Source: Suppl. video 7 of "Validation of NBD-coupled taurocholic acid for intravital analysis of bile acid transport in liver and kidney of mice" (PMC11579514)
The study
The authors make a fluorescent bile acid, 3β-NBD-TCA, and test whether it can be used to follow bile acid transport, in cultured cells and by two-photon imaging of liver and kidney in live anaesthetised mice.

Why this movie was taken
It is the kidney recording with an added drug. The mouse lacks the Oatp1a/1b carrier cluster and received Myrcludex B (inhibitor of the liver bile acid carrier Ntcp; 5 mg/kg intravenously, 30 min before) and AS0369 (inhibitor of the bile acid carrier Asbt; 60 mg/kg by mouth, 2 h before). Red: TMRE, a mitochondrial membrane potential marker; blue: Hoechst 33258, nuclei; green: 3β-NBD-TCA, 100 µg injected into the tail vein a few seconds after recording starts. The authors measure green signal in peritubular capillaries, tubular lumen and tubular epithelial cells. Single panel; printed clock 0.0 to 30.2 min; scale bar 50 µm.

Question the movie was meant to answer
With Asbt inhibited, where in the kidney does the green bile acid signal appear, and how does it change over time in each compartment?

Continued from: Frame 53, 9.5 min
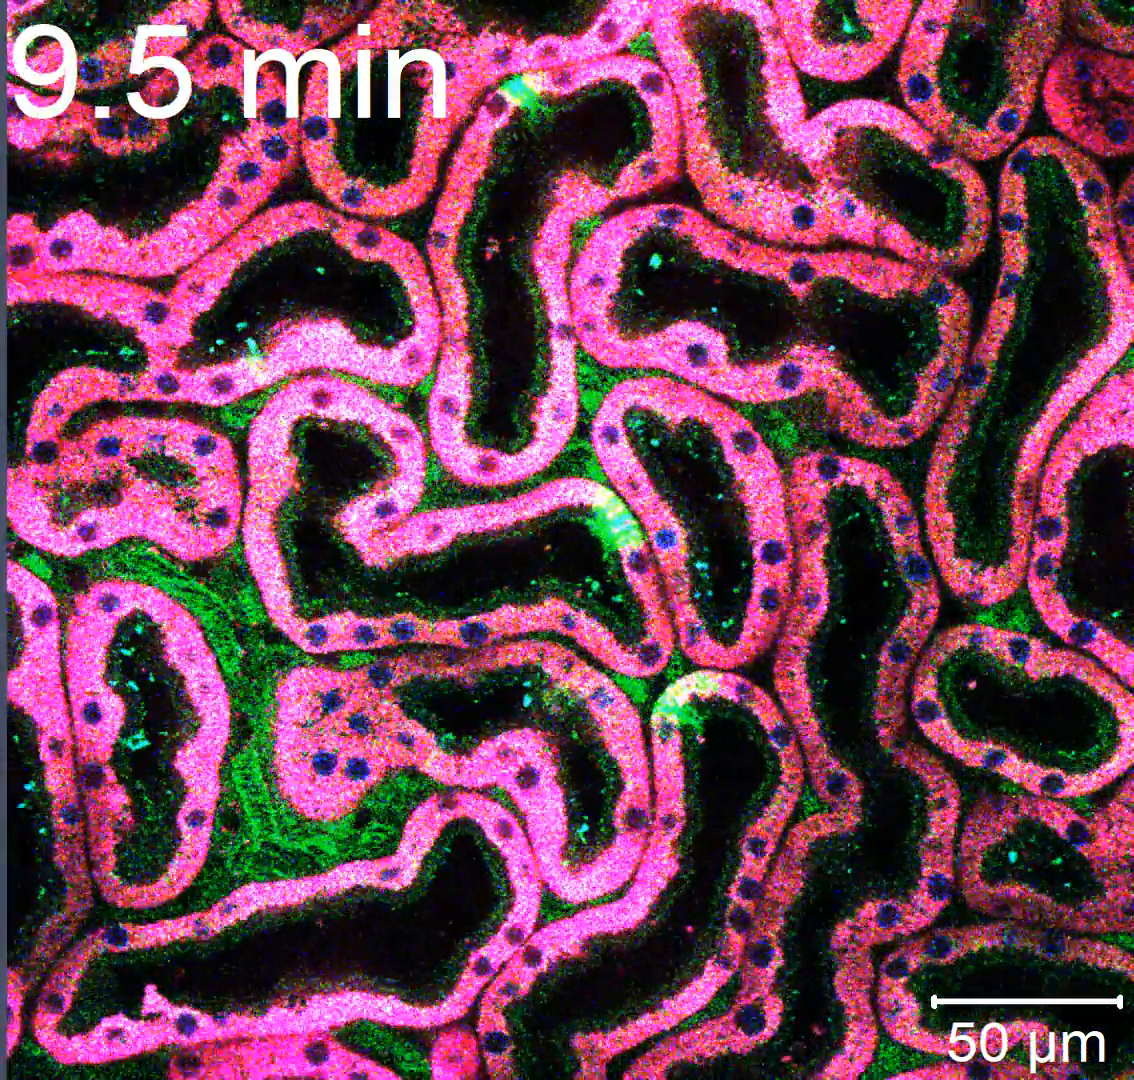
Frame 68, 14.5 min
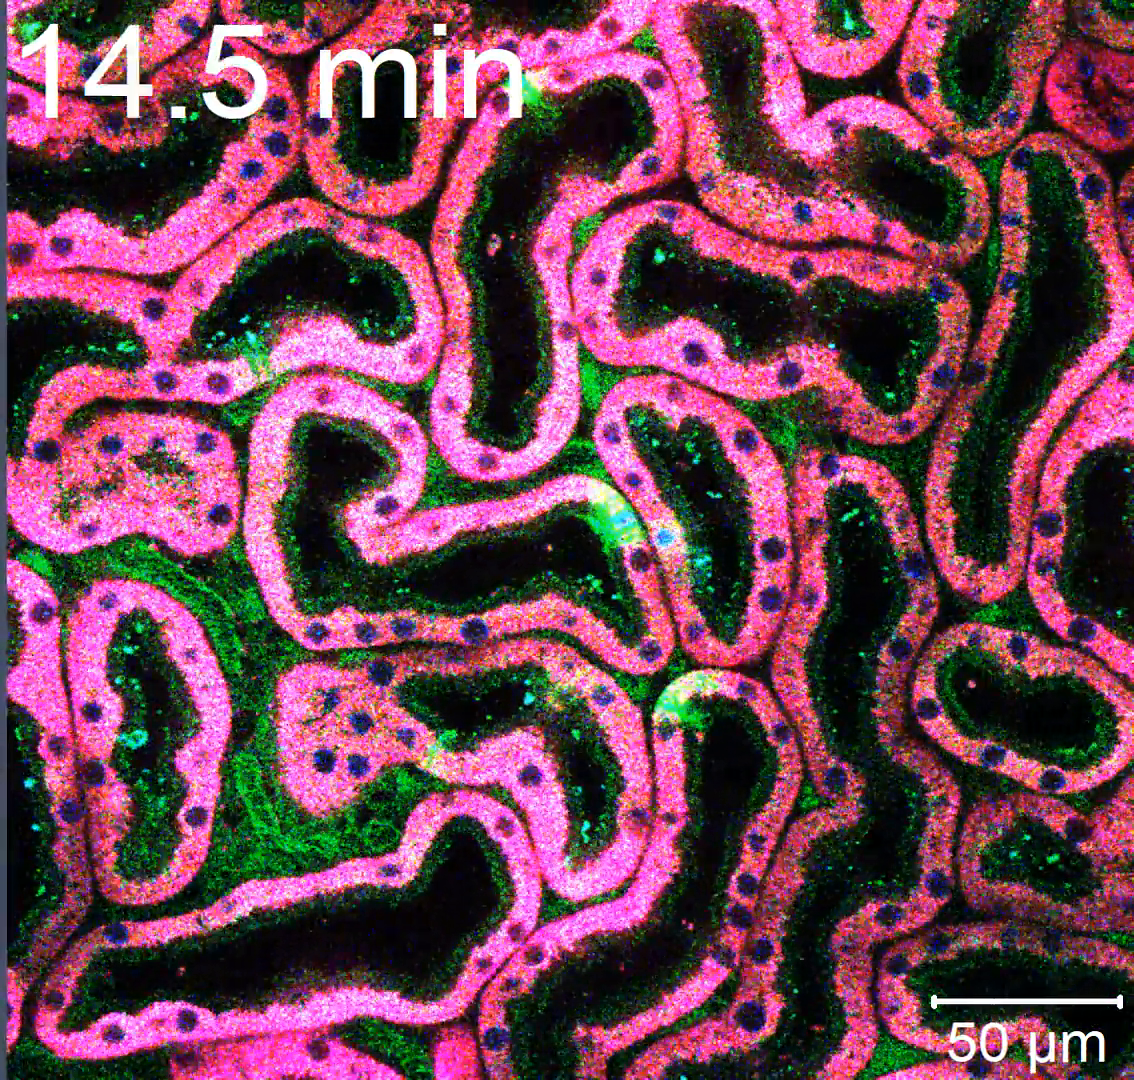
The kidney has settled into a slower phase: lumens stay open, so filtrate flow probably continues, and 3β-NBD-TCA shifts only gradually between compartments. Intertubular NBD fades by a little over a tenth, suggesting slow clearance from blood or retention in the interstitium. The brush-border rim gains about as much as three-tenths of its earlier rise, while lumen centres stay dark, as expected if some bile acid is held at the apical surface and the rest is carried onward or remains dilute. TMRE stays strong, and the epithelium keeps its diffuse NBD gain, about 40% above background, without clear further loading under Asbt inhibition.

Single cells go further. In an oval tubule, a wall cell beside an existing NBD-rich cell brightens in Hoechst and then in NBD from about 10 min, its nuclear NBD roughly doubling by 14.5 min while TMRE around it is kept. Joint Hoechst and NBD entry favours increased membrane permeability over selective transport, before any loss of mitochondrial potential. Another cell at a tubule bend gains NBD by 14.5 min; it is less clear, and small depth shifts could contribute. A third cell's NBD streak spans its wall, with more specks beside its apical side, consistent with leakage or shedding into the lumen.

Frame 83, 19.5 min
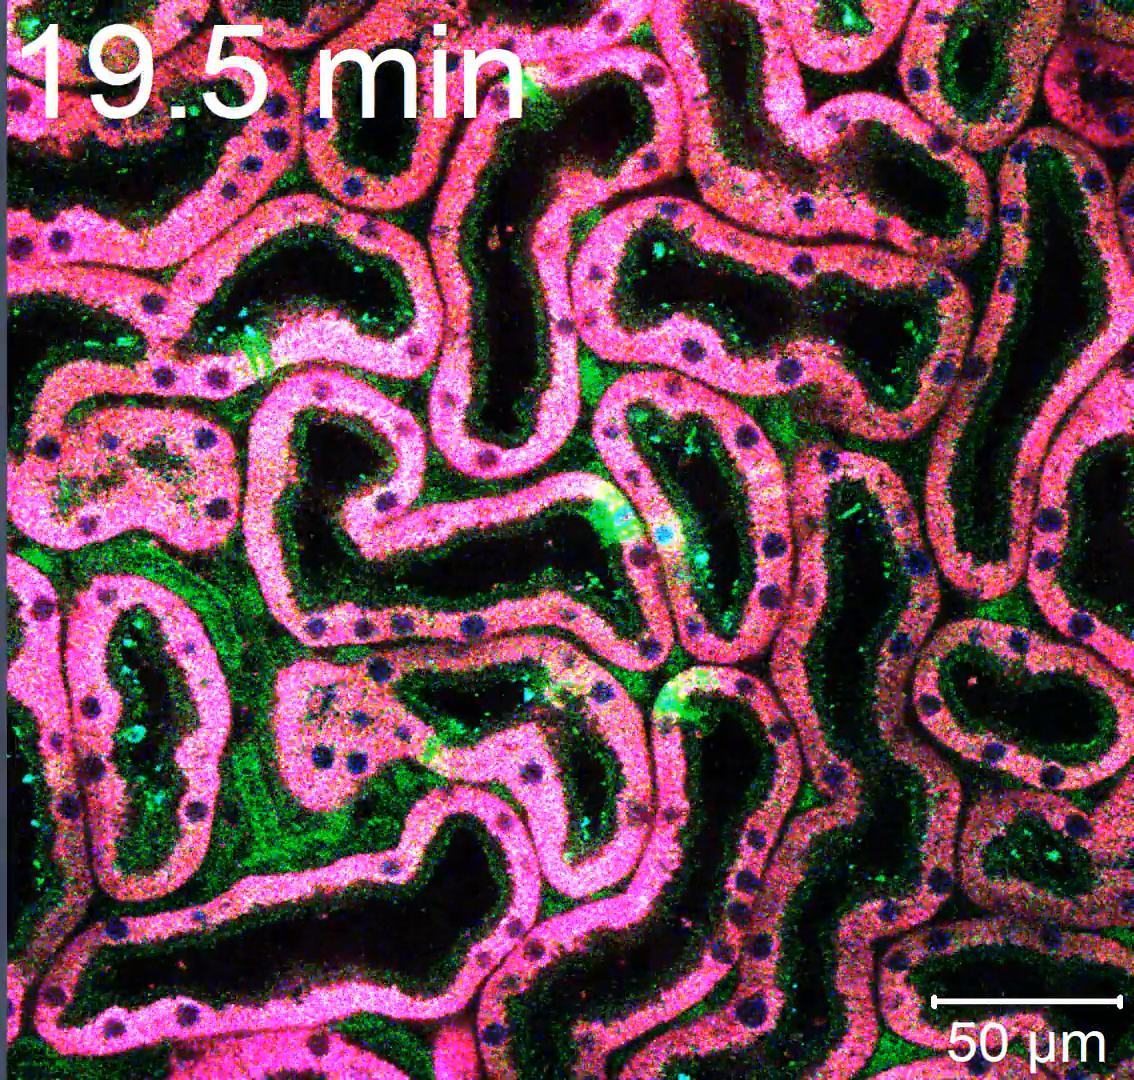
The kidney stays close to steady state: 3β-NBD-TCA remains between the tubules and as a brush-border rim around open, dark lumens, with little net change over five minutes. The slow intertubular loss, about a tenth, suggests that remaining dye in blood or interstitium clears slowly, as expected with liver uptake impaired, although binding to albumin or tissue could also hold it there. Most epithelial cells keep TMRE and hold a diffuse NBD signal about 40% above background, which barely rises despite continued exposure on both sides. Entry and export may therefore be near balance, or the dye may be retained.

Single cells remain the exception. The cell whose NBD streak spans its wall now interrupts the TMRE-rich epithelium more sharply, with separate stripes from base to apex, consistent with a damaged cell that is losing mitochondrial potential. In the oval tubule, the Hoechst- and NBD-bright cell persists and still keeps TMRE, and a patch of the opposite wall shows modest NBD gain from about 17 min, perhaps another cell becoming permeable. Neighbouring cells keep their TMRE, so any injury stays local.

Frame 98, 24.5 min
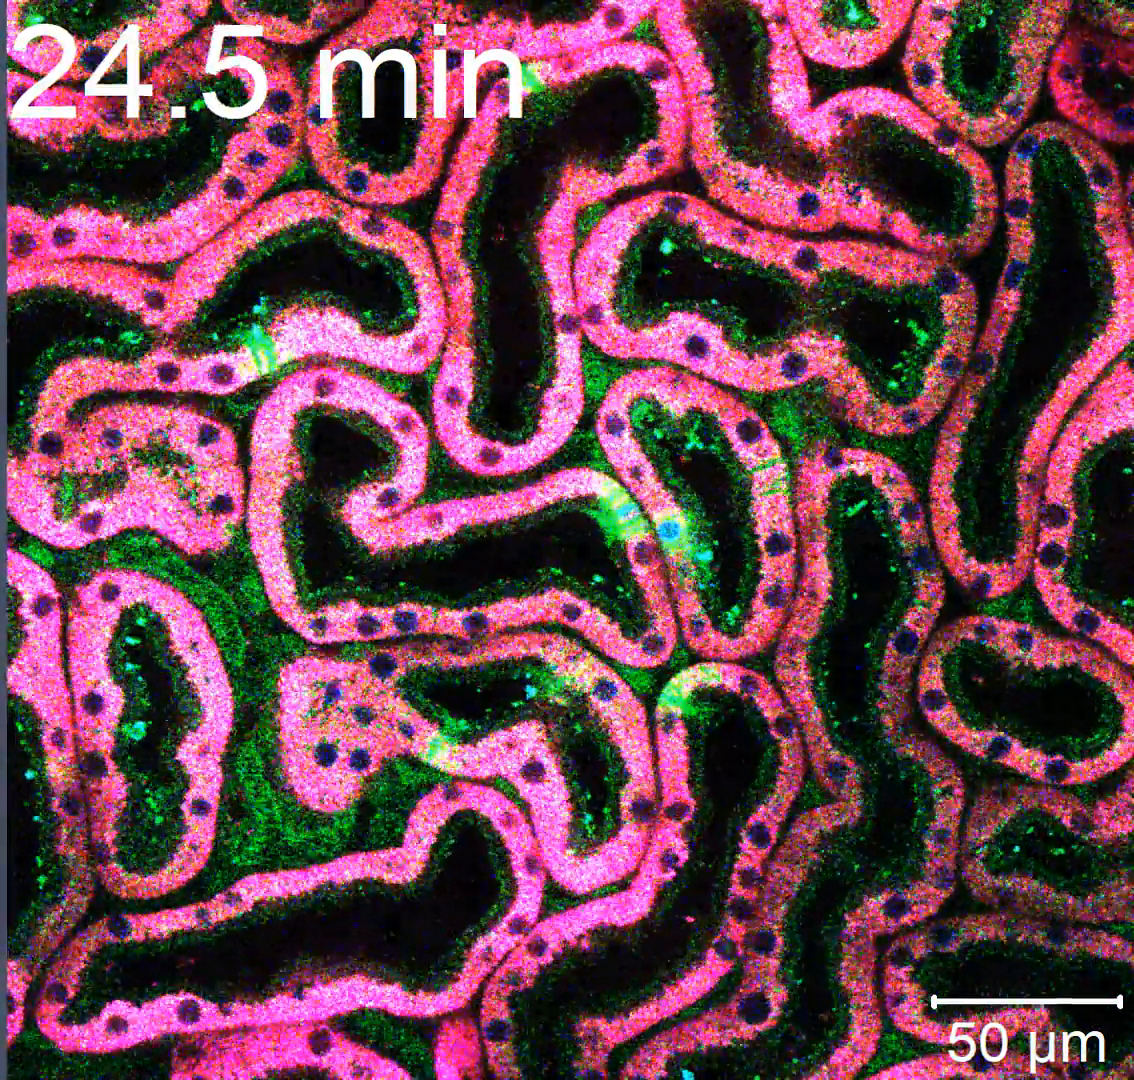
The kidney keeps 3β-NBD-TCA in nearly the same compartments: the intertubular signal declines slowly and the faint brush-border rim persists beside dark, open lumens. Most epithelium keeps its TMRE and its modest diffuse NBD gain, which does not clearly grow over another five minutes, so slow bulk loading under Asbt inhibition remains limited. Many luminal specks hold their positions, so they are probably attached to the brush border rather than carried by filtrate.

Isolated cells progress. In the oval tubule, the Hoechst-bright cell now loses its TMRE: the signal around its nucleus holds until about 20 min, then falls by roughly half between 21 and 25 min, while an NBD-filled apical plume thickens. Its Hoechst and NBD rose about ten minutes earlier, so permeability came first and mitochondrial depolarisation followed, as expected for a dying cell leaking into the lumen. Across the lumen, the patch noted at 17 min develops distinct NBD stripes from about 22 min, where TMRE also weakens slightly; early permeabilisation is likely, although selective uptake is not excluded.

The stripes run base-to-apex in differently oriented walls, which fits dye along basolateral infoldings between aligned mitochondria.

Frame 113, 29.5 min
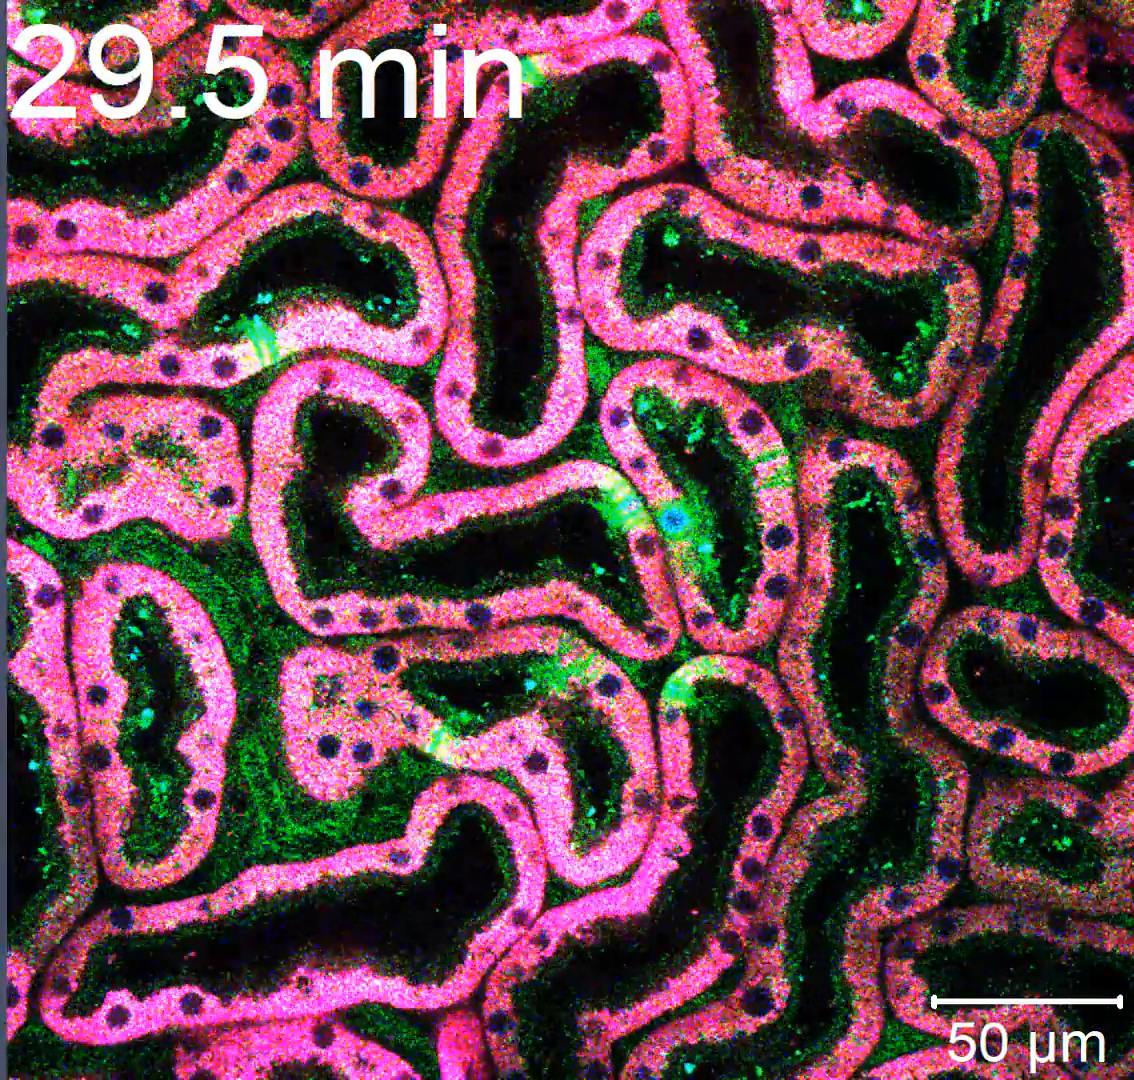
The kidney holds its distribution to nearly the end of the recording: 3β-NBD-TCA stays between the tubules and along the brush border, with open, dark lumens. The epithelium keeps its diffuse gain, about 45% above its own background, with little further loading. TMRE remains strong in most cells, so limited accumulation is unlikely to reflect a general energy failure that would remove the gradients for uptake. This fits reduced uptake under Asbt inhibition, but entry is not abolished.

In the oval tubule, the Hoechst-bright cell completes its loss of TMRE: by 29.5 min almost none remains around its nucleus, and NBD fills the cell across the wall and the dense plume on its luminal side. This is probably a dying cell. In the small convoluted tubule, NBD that was mainly an apical haze becomes base-to-apex stripes across its upper wall, clearest from about 27.9 min, while a cell in the opposite wall becomes a sharper NBD band. These cells are probably becoming permeable too, although a slight depth shift may contribute. Their TMRE-rich neighbours show that such strong entry remains exceptional.

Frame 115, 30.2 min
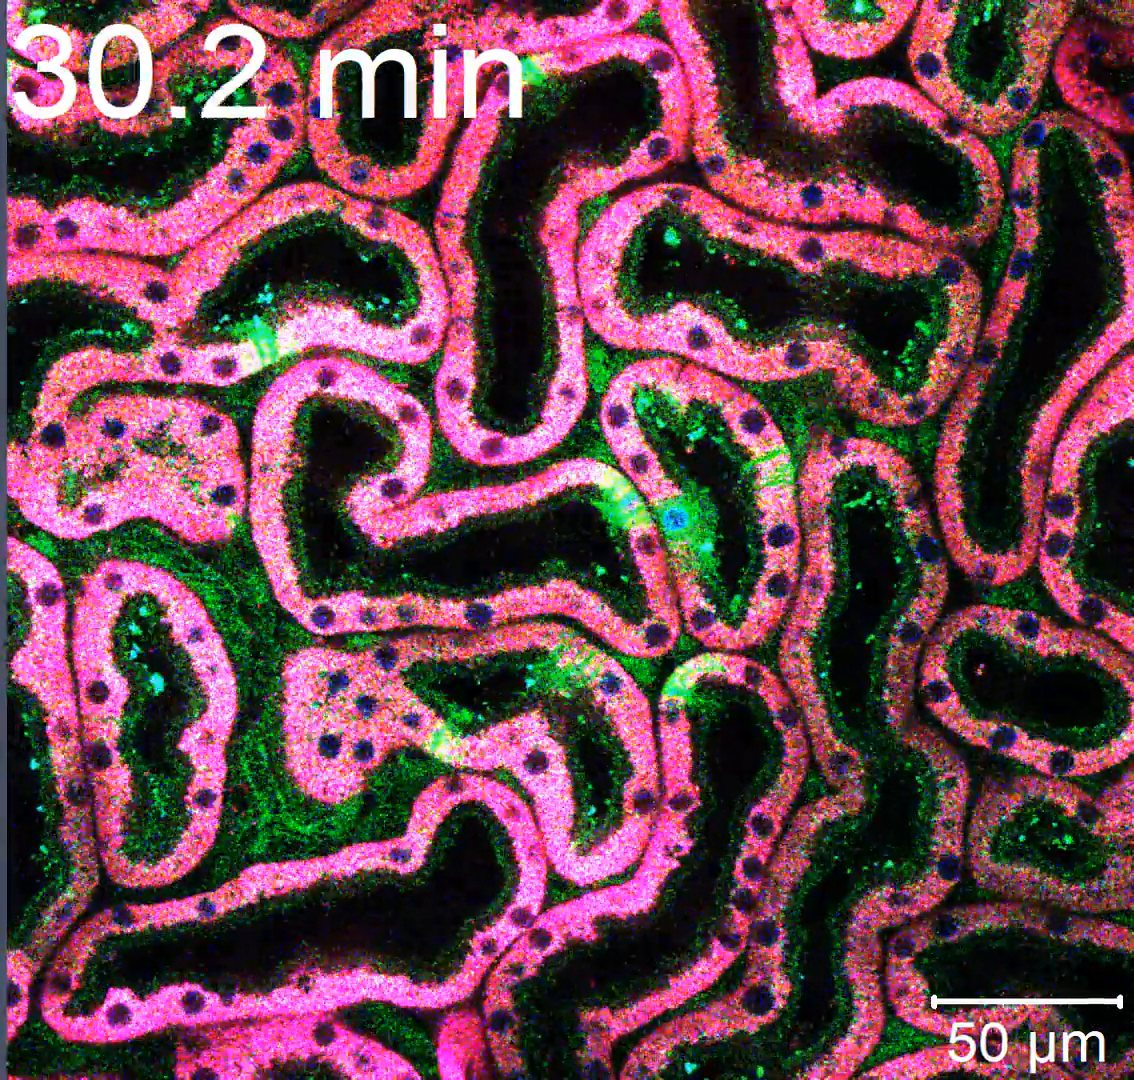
The kidney ends the recording in the same state: 3β-NBD-TCA remains between the tubules and as a faint brush-border rim around open, dark lumens. Most epithelial cells keep their TMRE and a diffuse NBD signal about 45% above their own background after 30 min of exposure. The striped NBD-rich cells persist, and in the oval tubule the Hoechst-bright cell and its plume remain filled with NBD and nearly without TMRE, with no new spread through the epithelium.

No lasting change is visible in these last 40 s. In the small convoluted tubule, a sliver of lumen and a nucleus replace each other at its blunt end as the plane moves slightly, while the stripes in its upper wall stay visible, so those stripes do not depend on that shift.

Overall, filtered bile acid mostly remains outside the epithelium or enters it only modestly while Asbt is inhibited, with strong entry limited to a few probably damaged cells. Residual Asbt activity, entry from the blood side, or uptake matched by export could each explain the modest gain.

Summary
Blood delivers 3β-NBD-TCA to the peritubular capillaries, and glomerular filtration can carry its unbound fraction into tubules, where apical Asbt normally recovers it. The dye lights up the intertubular spaces from about 0.3 min and is strongest there at about 2 to 3 min. Faint luminal NBD appears from about 1.2 to 1.5 min. Many lumens narrow between about 2.2 and 3.5 min, to roughly half their total area, and reopen one by one between about 4.2 and 6.9 min, probably through a temporary loss of filtration flow. Reopened lumens have dark centres and an NBD rim along the brush border, which grows until about 14.5 min and persists to 30.2 min. Intertubular NBD falls slowly to about half its peak by the end, as expected if liver clearance is impaired. Most epithelial cells keep their TMRE, so their mitochondria stay polarised, and show a modest diffuse NBD gain: about 40% above their own background by 3.2 min, then nearly flat. A few isolated cells take up NBD strongly, some from about 0.5 to 0.6 min and others from about 10 min onward; several are probably damaged.

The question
The movie answers this partly. Most NBD lies between tubules: bright at 3.2 min, weaker at 9.5 min, and still present at 19.5 and 30.2 min. In lumens, haze at 3.2 min gives way to a brush-border rim by 9.5 min that remains to the end. The haze coincides with collapse, so this luminal time course is not a clean measure of filtration. The epithelium rises early and then plateaus. The gain persists while the capillaries fade, TMRE does not rise with it, and nuclei become darker relative to cytoplasm, so at least part is probably inside cells. In the study's companion kidney recording without the Asbt inhibitor (Suppl. video 6), the typical epithelial gain is similar at 3 min but continues to about 55% at 20 min, and whole tubule segments load to two to three times their background. That strong segmental loading is absent here, which fits Asbt inhibition limiting uptake without abolishing entry. This compares one recording with another in different fields, so it suggests rather than proves the drug effect. A brush-border rim also forms without the inhibitor.

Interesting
Tubules close and reopen asynchronously (about 2.2 to 6.9 min), while one tall tubule stays open. This could mean transient loss of filtration pressure, from the injection, anaesthesia or vascular tone. I am fairly confident the narrowing is mostly real, although the kidney also moved, but not of its cause. The companion recording without inhibitor shows no such collapse, so injection alone need not cause it. In rats, tubular lumens narrow within 10 min of reperfusion after severe ischaemia, but with brush-border loss [PMC8050301]; the quick recovery with TMRE kept here looks milder. Vehicle injection with blood-pressure recording and a freely filtered tracer would test it.

One cell in the oval tubule shows an order of events: Hoechst and NBD rise from about 10 min, and TMRE is lost only from about 21 min and nearly gone by 29.5 min. Permeability before depolarisation suggests membrane damage came first. Other cells fill in base-to-apex stripes beside unaffected neighbours; selective uptake remains possible where TMRE persists. A membrane-impermeant dye, lower laser power and cell-type markers would separate injury, phototoxicity and transport.

The modest, widespread epithelial gain under Asbt inhibition needs an explanation: incomplete inhibition, entry from the blood side, or a change in autofluorescence. Asbt-deficient mice, a blocker of basolateral organic anion carriers such as Oat3, and an unconjugated NBD control would separate these.

